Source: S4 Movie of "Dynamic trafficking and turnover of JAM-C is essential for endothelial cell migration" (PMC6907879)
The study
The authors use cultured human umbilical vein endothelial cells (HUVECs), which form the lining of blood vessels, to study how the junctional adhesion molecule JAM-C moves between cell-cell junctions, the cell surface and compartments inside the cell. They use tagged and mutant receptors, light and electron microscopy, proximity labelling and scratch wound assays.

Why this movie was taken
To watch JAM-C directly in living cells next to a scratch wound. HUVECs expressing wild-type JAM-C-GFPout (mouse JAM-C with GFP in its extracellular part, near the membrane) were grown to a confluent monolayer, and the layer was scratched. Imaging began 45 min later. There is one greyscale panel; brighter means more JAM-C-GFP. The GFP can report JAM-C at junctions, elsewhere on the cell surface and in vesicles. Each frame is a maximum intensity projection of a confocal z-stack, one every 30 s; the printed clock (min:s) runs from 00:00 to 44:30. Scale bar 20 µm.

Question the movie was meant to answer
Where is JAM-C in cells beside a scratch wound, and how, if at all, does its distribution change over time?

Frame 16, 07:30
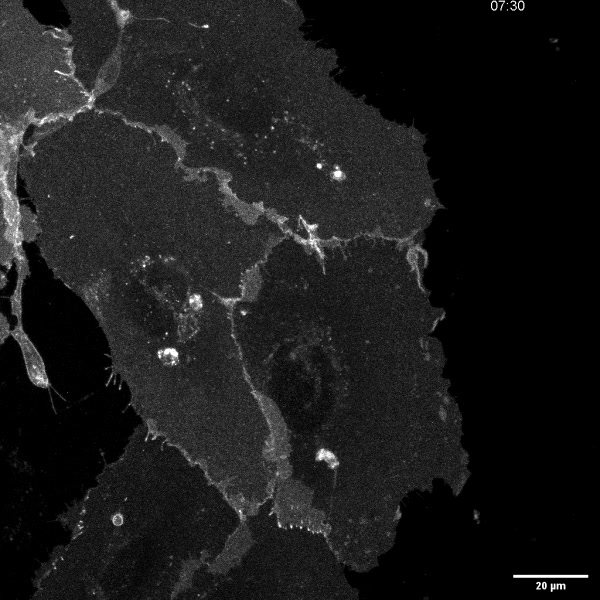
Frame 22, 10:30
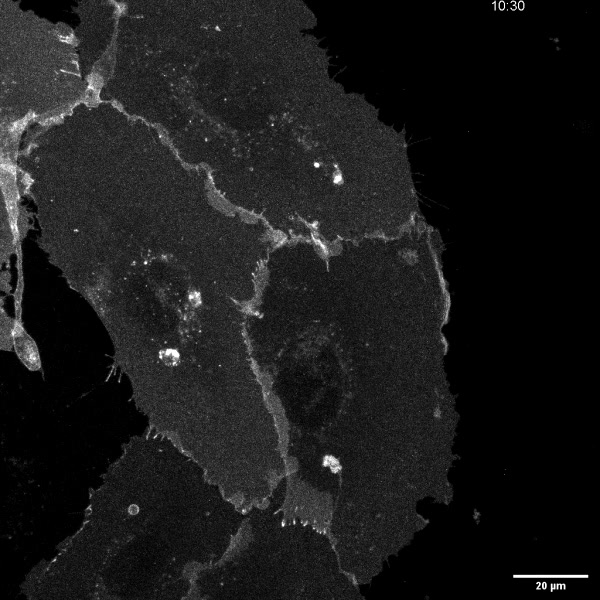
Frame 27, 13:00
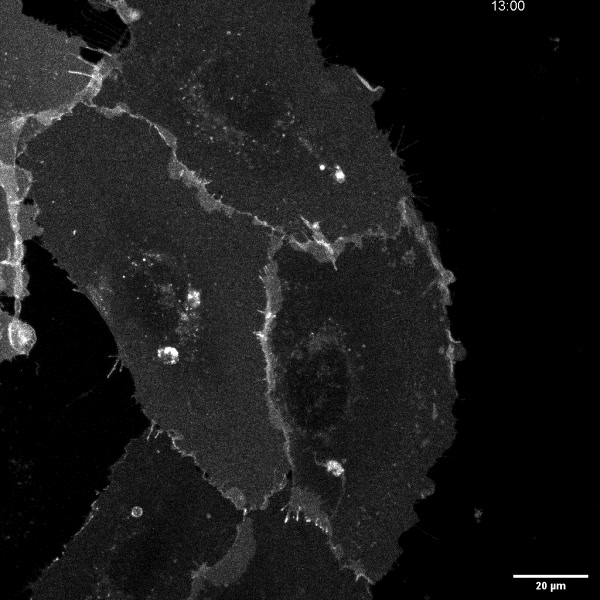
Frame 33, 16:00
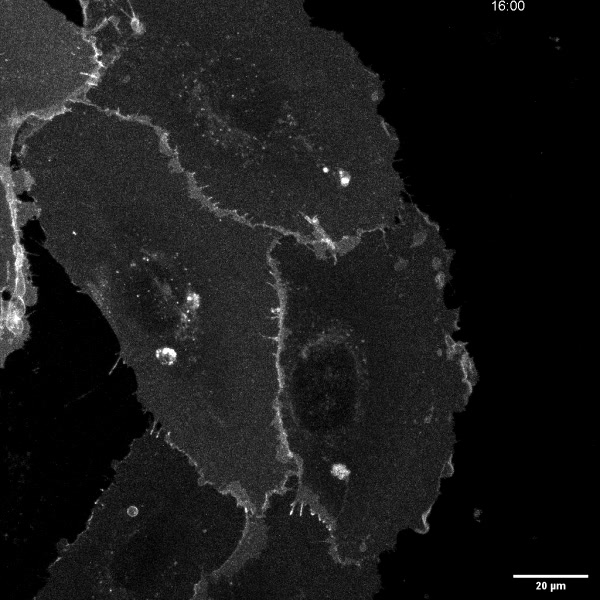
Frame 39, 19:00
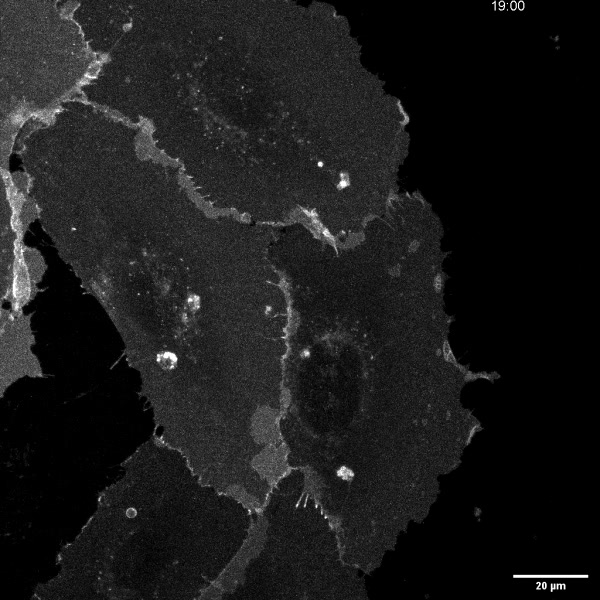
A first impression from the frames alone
A junction-associated JAM-C punctum appears to cross from the lower cell's side into the middle cell and move to the perinuclear cluster. Seen: a punctum appears beside the border on the lower cell's side at about 05:30, travels with the border and merges with it. It is left over the middle cell from about 17:00, near a stretched thread, then lies free as a close pair and moves inward over roughly 25 minutes until it is about 4 µm from the cluster. Known: claudins can be taken up with neighbour membrane by cross-over endocytosis. Inference: whole junctional membrane, perhaps both cells' JAM-C, may be pinched off as a border slides away and then delivered to a degradative or sorting compartment. Identity is uncertain while it passes through the bright junction.

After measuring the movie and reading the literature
A junction speck may pass between neighbouring cells
In one event, a bright speck of the junction protein JAM-C formed on one side of a sliding border between two cells, was probably the same speck seen later on the other side, and then moved about 20 micrometres inward over 28 minutes; whether one cell took it from the other was not tested.

Transfer between cells was not tested: it needs two colours, surface quenching or z sections, and this movie has one colour in projection. What follows is 1 event at 1 border; 0 of 3 other movies showed a completed crossing, two of them only sampled.

As the lower, leading cell slides towards the wound, it overlaps the middle cell at a three-cell corner. At about 05:30 a JAM-C punctum condenses at the lower-cell-side edge of that overlap. It travels with the border at 1.06 µm/min until 16:00. The border then moves on and leaves it over the middle cell, near threads pointing into that cell, on pixels at the middle-cell level. It runs 19.6 µm inward, stop-and-go, ending 3.9 µm from the brightest perinuclear object, which itself also moved.

Two links are weaker than the first reader suggests. Before crossing, the spot has lower-cell pixels to its right and, from frame 17, below it, but the pixels around it at frames 15-16 are intermediate and the overlap touches it from above later, so it may have been joined to the middle cell all along. During crossing, several maxima compete for three frames, and afterwards it is 25% brighter. A matching doublet form and one V-shaped track favour a single object; I put that at about 75-80%.

Uptake of junctional membrane by the follower fits best, at about 40%. A surface bead dragged inward, two separate objects, or a spot of the middle cell throughout share most of the rest. The same movie has a bead that detaches from a thread and stays over another cell, and S1 has puncta over a neighbour that never move inward. Delivery to a degradative compartment is not supported: the lumen-facing GFP keeps pace with the cell's signal until about frame 80, and the late drop has other explanations.

The paper reports vesicles at remodelling junctions, not crossing; Fig 9A magnifies another border. Transfer is established for VE-cadherin in HUVEC and for claudins, and follower cells engulf leader-cell junction fingers. What is left as new is JAM-C as a possible cargo. JAM-C cotraffics with VE-cadherin, so this would be unsurprising (inference), though an earlier report cited in a check found JAM left out of claudin transfer. Mixed-colour cells with surface quenching would decide it.

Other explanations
1. Remnant or retraction-fibre bead on the neighbour's surface, dragged inward by surface flow or engulfed late: about 20%. For: no dimming for over 20 min; ring bead in the same movie. Against: 20 µm run, up to 1.57 µm/min. Nearby threads seem to stay in place, but only by eye; surface flow was not measured.

2. Two objects: a lower-side spot lost in the border, and a separate middle-cell carrier made there, as in the paper's ordinary endocytosis: about 20%. For: 3-4 maxima at frames 28-30, 25% higher brightness. Against: matched doublet, V track.

3. It belongs to the middle cell throughout, for example a protrusion tip or a spot at its free edge: about 15%. For: first seen at that edge; intermediate brightness around it at frames 15-16 and the overlap touching it later. Against: lower-cell level to its right and below.

4. Debris settling from the medium, or an artefact: about 5%. For: faint isolated spots at frames 11-12. Against: build-up over three frames, flexible tail, no splice or saturation.

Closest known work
Nearest, PMC3946293 (opened, passages): VE-cadherin trans-endocytosis in endothelial cells including HUVEC. Same: junction pieces bud from the contact and are pulled into the neighbour, filmed live, both directions. Differs: two colours and permeabilisation staining prove transfer; cargo is VE-cadherin. It cites an earlier report that JAM (member not named in the passage) is not co-endocytosed with claudin. Left as new: only the possible JAM-C cargo and the slow ride with a sliding three-cell corner, from 1 event.
PMC5557494 (opened, passages): claudins and occludin cross over in double-membrane vesicles to lysosomes in MDCK cells, where pH-sensitive YFP dims. Differs in cell, protein and setting.
PMC13404086 (opened, passages): leader-cell VE-cadherin fingers engulfed by followers, with budding membranes. Same geometry; no JAM-C in the passages returned.
PMC12350915 (opened, passages): JAM-C review; reinternalisation and cotraffic with VE-cadherin, no transfer in the passages returned.
PMC6159904 (Hayer 2016): tried, not available.
PMC11473597 (listing only): migrasomes, relevant to rival 1.
PMC6907879 (source, opened): JAM-C cotraffics with VE-cadherin.

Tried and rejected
Noise, splice and saturation rejected. Drift rejected from opposite motions; the debris control failed. A cluster track jumped and was replaced. A second spot that brightens in the lower cell from frame 36 grows there and does not cross. The ring bead is a separate bead; its late track (frames 70-90) dims and is not trusted. My own first reading, that the spot lay wholly on lower-cell-only pixels at frames 15-21, was withdrawn after rechecking a check. Not done: a count over all borders, a measure of surface flow, frame-by-frame search of S2 and S3.

